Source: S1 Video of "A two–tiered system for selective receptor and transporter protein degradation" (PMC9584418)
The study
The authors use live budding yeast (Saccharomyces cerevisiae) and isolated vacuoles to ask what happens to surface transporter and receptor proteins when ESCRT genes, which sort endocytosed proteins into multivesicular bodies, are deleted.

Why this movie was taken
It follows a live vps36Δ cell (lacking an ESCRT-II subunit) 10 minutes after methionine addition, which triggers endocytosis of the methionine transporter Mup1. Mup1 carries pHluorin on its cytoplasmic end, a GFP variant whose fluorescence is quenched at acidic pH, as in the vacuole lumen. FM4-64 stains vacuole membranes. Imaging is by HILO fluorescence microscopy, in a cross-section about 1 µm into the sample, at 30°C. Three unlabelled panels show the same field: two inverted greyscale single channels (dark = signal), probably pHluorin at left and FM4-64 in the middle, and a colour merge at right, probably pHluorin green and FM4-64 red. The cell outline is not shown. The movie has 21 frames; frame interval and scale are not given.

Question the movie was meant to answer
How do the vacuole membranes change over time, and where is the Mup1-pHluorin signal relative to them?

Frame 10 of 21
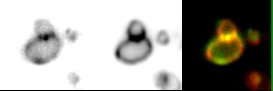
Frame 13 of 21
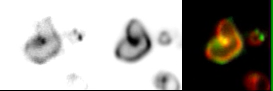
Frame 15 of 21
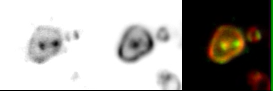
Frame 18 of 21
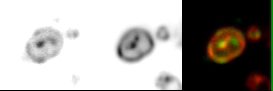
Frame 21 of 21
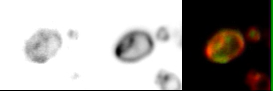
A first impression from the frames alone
Two Mup1 foci keep their spacing after fusion, and a faint second focus persists to the last frame. Seen: from frame 14 two Mup1 foci lie roughly a third of a vacuole width apart and shift together relative to the wall. FM4-64 marks the first and the region between or beside them, but not the second from frame 16. A faint Mup1 spot near the second position can still be made out at frames 19–21, and at frame 21 its spacing from the recovered fragment signal is similar. Inference: they may be two Mup1-rich ends of one curled or dumbbell-shaped membrane, with the second end poor in FM4-64 or out of focus. If so, more Mup1 is inside than the fragment alone suggests. Two independent objects, such as an endosome over the vacuole, would not be expected to keep their distance while the fragment changes shape, but the sample is one pair and the late spot is near the haze level.

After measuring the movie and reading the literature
Second transporter spot beside internalised vacuole membrane
In one filmed yeast cell, two spots of the transporter Mup1 rather than one appear inside the outline of a newly fused vacuole, and the second carries no detectable membrane dye from its third frame, but the movie cannot show whether it is part of the same membrane piece or a separate body.

The movie cannot decide whether the second focus belongs to the fragment. The deciding tests (two-colour volumes, an endosome marker, more events) cannot be run, and the spacing test is not significant on the frames where both foci are clear (F14-18 P=0.069; F15-18 P=0.13).

When two vacuoles fuse at the rim of their contact zone, the encircled membrane is released inside as an intralumenal fragment. In this one event, of one pair over eight frames, a second Mup1 focus accompanies the fragment. Two interior peaks are found in 8 of 8 frames, against none in the lower vacuole's lumen in the 13 earlier frames. From frame 16 the second focus has negative FM4-64 contrast in 6 of 6 frames, while the first is positive in 8 of 8. These parts are seen.

Spacing averages 12.3 px, SD 1.35. Over all eight frames this is steadier than random placement (P=0.018 and 0.031) or a confined random walk (P=0.011), but that depends on late frames where the second spot is a diffuse patch at the fit limit. Steps correlate after removing vacuole movement (0.59-0.81), yet both foci also move with the wall, and distances to landmarks vary only a little more. Identity between frames 14 and 15 is ambiguous. Persistence to frame 21 is a measurable faint peak, not a proven object.

One folded or edge-rich fragment (40%) fits the origin at the contact zone, the dye lying between the foci at frame 14 and the equal sharpness at frames 14-16. Against it, no clear bridge reaches the second focus at F16-18, the fragment's axis diverges from the pair axis and dye is missing at one end. An endosome or vesicle pressed against the vacuole (30%) fits the many Mup1 puncta in these cells at this time (Fig 1C) and the green-dominated spots nearby; dye-positive class E puncta and the sharpness count against it. A separate fragment (20%) also remains. The cause of the missing dye is untested.

A steady dye-poor second focus repeats in 0 of 3 other movies. S3 has two Mup1 peaks in 6 of 6 late frames, both dye-positive; S2 has scattered weak dye-poor peaks in 6 of 12 frames.

Fig 3D prints the two-focus frame and later arrows only one; the authors discuss a tube or flap in general terms. The Hxt3 paper reports the same kind of event. What remains new is a single-event detail, unexplained and modest.

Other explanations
(1) Endosome or vesicle against or pressed into the vacuole, about 30%. For: about three quarters of vps36Δ cells show Mup1 puncta 10 min after methionine (read from Fig 1C); green-dominated spots flicker round the neighbouring vacuole (dye/pHluorin contrast ratio 0.05-0.35 in 12 of 21 frames); the second focus at F15 is by the dye-bright right wall. Against: those neighbouring spots show positive dye contrast in 21 of 21 frames (though they sit on a stained ring), the second focus negative in 6 of 8; class E puncta are described as FM4-64-positive; it is as sharp as the fragment at F14-16.
(2) A separate second fragment from the same fusion, about 20%. For: same place and time, no bridge. Against: similar dye would be expected.
(3) Other, about 10%, including unresolved identity swap or wall fold. For F19-21 alone, haze or residual fold is about 50%.
(4) Channel delay or misregistration, a small part of (3): panels match the merge to 0.4 px, which does not test camera registration; channel timing is not given.

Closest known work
Nearest: PMC9584418 (source, opened): same event, ILF with Mup1, and tube/flap intermediates; left over is the dye-poor second focus. Next: PMC6299085 (opened at selected passages): Hxt3-GFP on newly formed ILFs in live fusion; same process; passages read do not mention paired foci or dye-poor ILFs; its figures and movies were not viewed. PMC9282455: opened, no match for ILF terms. Abstracts only: PMC5940143 (Mup1-pHluorin screen), PMC5507667 and PMC7542719 (ESCRT-dependent internalisation of vacuole membrane). Mattie 2017, McNally 2017 and Yang 2021, cited by the authors, did not appear in the searches, so prior reports of paired foci cannot be excluded.

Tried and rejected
Steady spacing as proof of a link: rejected. All 8 frames beat chance (P 0.011-0.031), but the clear frames alone do not (P 0.069, 0.13) and the pair was chosen after looking. Co-movement as proof: rejected; wall patches co-move too (dye wall patches 0.44-0.72), though correlation survives centre correction in 12 of 12 variants. Simple one-frame channel delay: does not explain F17-21. Detector false positives: none before fusion, 13 frames. A steady dye-poor second focus in S2-S4: 0 of 3; but scattered dye-poor peaks occur in S2, so a weak dye-poor peak is not by itself unusual.

